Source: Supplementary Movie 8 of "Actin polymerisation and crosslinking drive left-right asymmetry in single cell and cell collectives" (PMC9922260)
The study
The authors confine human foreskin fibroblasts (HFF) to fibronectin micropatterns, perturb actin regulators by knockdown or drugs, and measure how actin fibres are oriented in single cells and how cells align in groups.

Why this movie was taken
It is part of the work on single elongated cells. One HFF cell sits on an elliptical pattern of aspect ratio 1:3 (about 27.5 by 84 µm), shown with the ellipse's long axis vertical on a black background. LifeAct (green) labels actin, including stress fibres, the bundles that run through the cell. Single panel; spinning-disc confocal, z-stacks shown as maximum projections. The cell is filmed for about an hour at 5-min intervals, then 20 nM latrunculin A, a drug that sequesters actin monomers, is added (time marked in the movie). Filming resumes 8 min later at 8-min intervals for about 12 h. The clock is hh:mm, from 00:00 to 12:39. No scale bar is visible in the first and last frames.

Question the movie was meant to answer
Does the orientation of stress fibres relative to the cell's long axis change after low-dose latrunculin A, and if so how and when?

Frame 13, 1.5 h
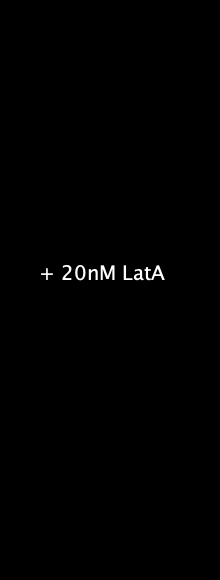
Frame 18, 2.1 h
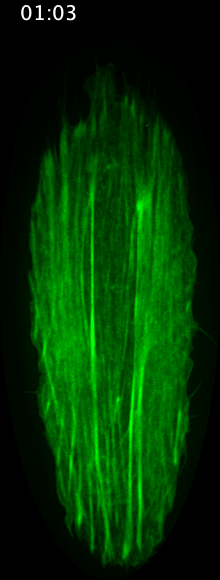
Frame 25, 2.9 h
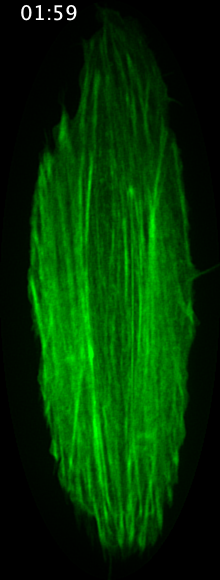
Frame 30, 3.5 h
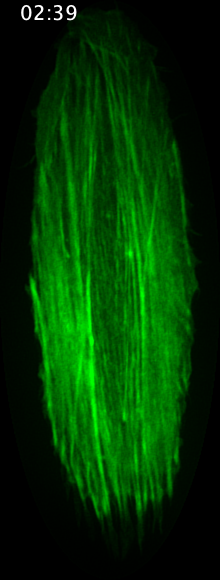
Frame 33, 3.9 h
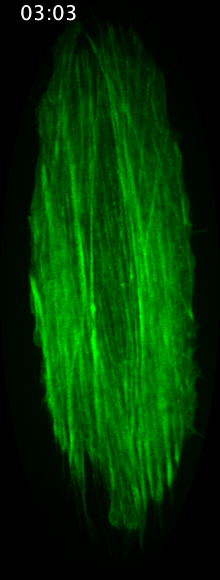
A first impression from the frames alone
The lean reverses by passing through a still-aligned, balanced state, not through disorder. Seen: the mean lean goes from about +2.7 degrees at 00:55 to near zero at 01:03, changes sign by 01:11-01:19 and passes -5 by 03:03. Long pole-to-pole fibres are present in every frame. Near zero, the lower half holds mirror-like tilts that converge on the pole, so the zero is partly two opposed populations cancelling. Inference: low-dose monomer sequestration shifts the balance between two opposing handed tendencies rather than abolishing handedness. Fibres that had simply lost their bias would be expected to stop near zero. The sign change is probably what the study set out to test; the intermediate state is the less obvious part.

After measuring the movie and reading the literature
Actin lean reverses while fibres stay aligned
In the three filmed fibroblasts whose actin handedness reversed (two on adding a low dose of an actin-sequestering drug, one on removing it), the fibres passed through an untilted but still ordered arrangement, mostly as one gradually shifting group rather than two opposed groups cancelling out; in the elongated cell the inner fibres were already turning that way before the drug.

What cannot be settled comes first. No vehicle-only cell on this ellipse and no dose series exist among the movies, so the cause and timing of the turn in this cell, and any molecular balance of opposing tendencies, remain untested.

A fibroblast on an ellipse normally carries actin bundles leaning a few degrees to the right; low-dose latrunculin A makes them lean left. The first reader proposed passage through an aligned state in which two opposed populations cancel. The aligned passage is there. The cancelling populations are mostly not.

Tilt went from +2.6 degrees before drug to +0.7 at 01:03, zero near 01:11 and -5.4 at 03:03. Fibres stayed ordered throughout, though sharper images after the gap may exaggerate the gain in order. The mirror-like convergence at the lower pole was there before the drug and reflects the taper of the cell.

Exchange of weight between right- and left-leaning fibres should broaden the angles near zero. Using only post-drug frames as templates, a mirrored mixture fitted better in 0 of 11 frames and a start/end mixture in 2 of 10. The upper third went the other way, 8 of 10, where a new slanted bundle grew beside older fibres. In two circular cells, one receiving the drug and one having it washed out, mixtures won in 0 of 10 and 0 of 7 frames; the spread was 21 and 24 degrees where cancellation predicted 34 and 37. Their sectors did not cross in step, so a zero average also hides regions at different stages. A two-Gaussian test I had used lacked power and is withdrawn.

This cell carries two warnings. Its inner fibres were already turning at about -3.1 degrees per hour before the drug and continued at -2.8. The abrupt drop at 01:03 is mainly at the edge, while the upper pole pulled back, so medium exchange may contribute. One untreated elliptical cell did not reverse. How fibres turn is unresolved: whole-cell rotation is excluded, local tilting and turnover are not separated.

The paper plots this very trace through zero and prints the near-zero frame, shows treated cells settling left of zero, fits two peaks between cells or cultures, and discusses a separate sinistral mode. Supplementary Fig. 13 shows fixed end states only. What remains, in three cells, is that the spread within a cell mostly shifts as one peak: a modest addition.

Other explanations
1. Two visible populations trading weight. For: upper third (8 of 10 frames), left half mirrored mixture 4 of 11, small start-end separation (6 deg) weakens the test. Against: whole cell 2 of 10 and 0 of 11, circular cells 0 of 17. As main account 15%; as a local contribution at the upper pole 60%. A balance of two molecular tendencies acting on one array is compatible with all data and not tested.
2. Spontaneous drift. For: core slope unchanged by the drug within error; later 1-h slopes range -2.2 to +2.5 deg/h. Against: tilt stays at about -4 to -7 deg from 03:03 to the end; Movie 7 does not reverse; Movie 4 was rising before drug and then reversed. 15% for the whole reversal, 55% as contributor to its start.
3. Medium exchange or contraction. For: abrupt edge change and pole retraction at 01:03. Against: cannot explain two further hours of fall. 50% for the edge step.
4. Image quality. Coherence change across the gap may inflate order but cannot flip the sign; post-drug-only templates keep the whole-cell result. Under 5%.

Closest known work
Nearest: PMC9922260 (source, opened): same cell, same mean trace through zero (Fig. 9k), reversal and washout movies. Left as new: only the within-cell angle-spread result. PMC6432717 (opened, passages): low-dose latrunculin A makes HaCaT cells swirl clockwise in 12 of 40 cells, starting from an untilted radial pattern; no reversal of an existing tilt. PMC10942803 (opened, passages): latrunculin A up to 10 nM moves C2C12 chirality from -0.89 to +0.72 between cultures; no within-cell transition. PMC12387757 (opened, passages): 2 uM latrunculin A stops Caco-2 rotation; a different dose and result. Theory papers cited as refs 39-40 by the source were not found by search and are unread.

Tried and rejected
Two-Gaussian BIC: withdrawn, no power. Pre/post mixture: biased by sharpness change, repeated with same-block templates. My earlier claim that the SD is lowest at zero tilt in all movies: dropped; in Movie 4 the crossing SD (20.1) exceeds its minimum (17.8 at frame 42). My earlier phrase 'whole array' dropped because sectors cross at different times. In circular movies the shifted fit could use either end template and angles beyond 55 deg from radial are cut, but the same cut applies to the predicted SD. Whole-cell rotation rejected. Tile table was cut off after about three rows.

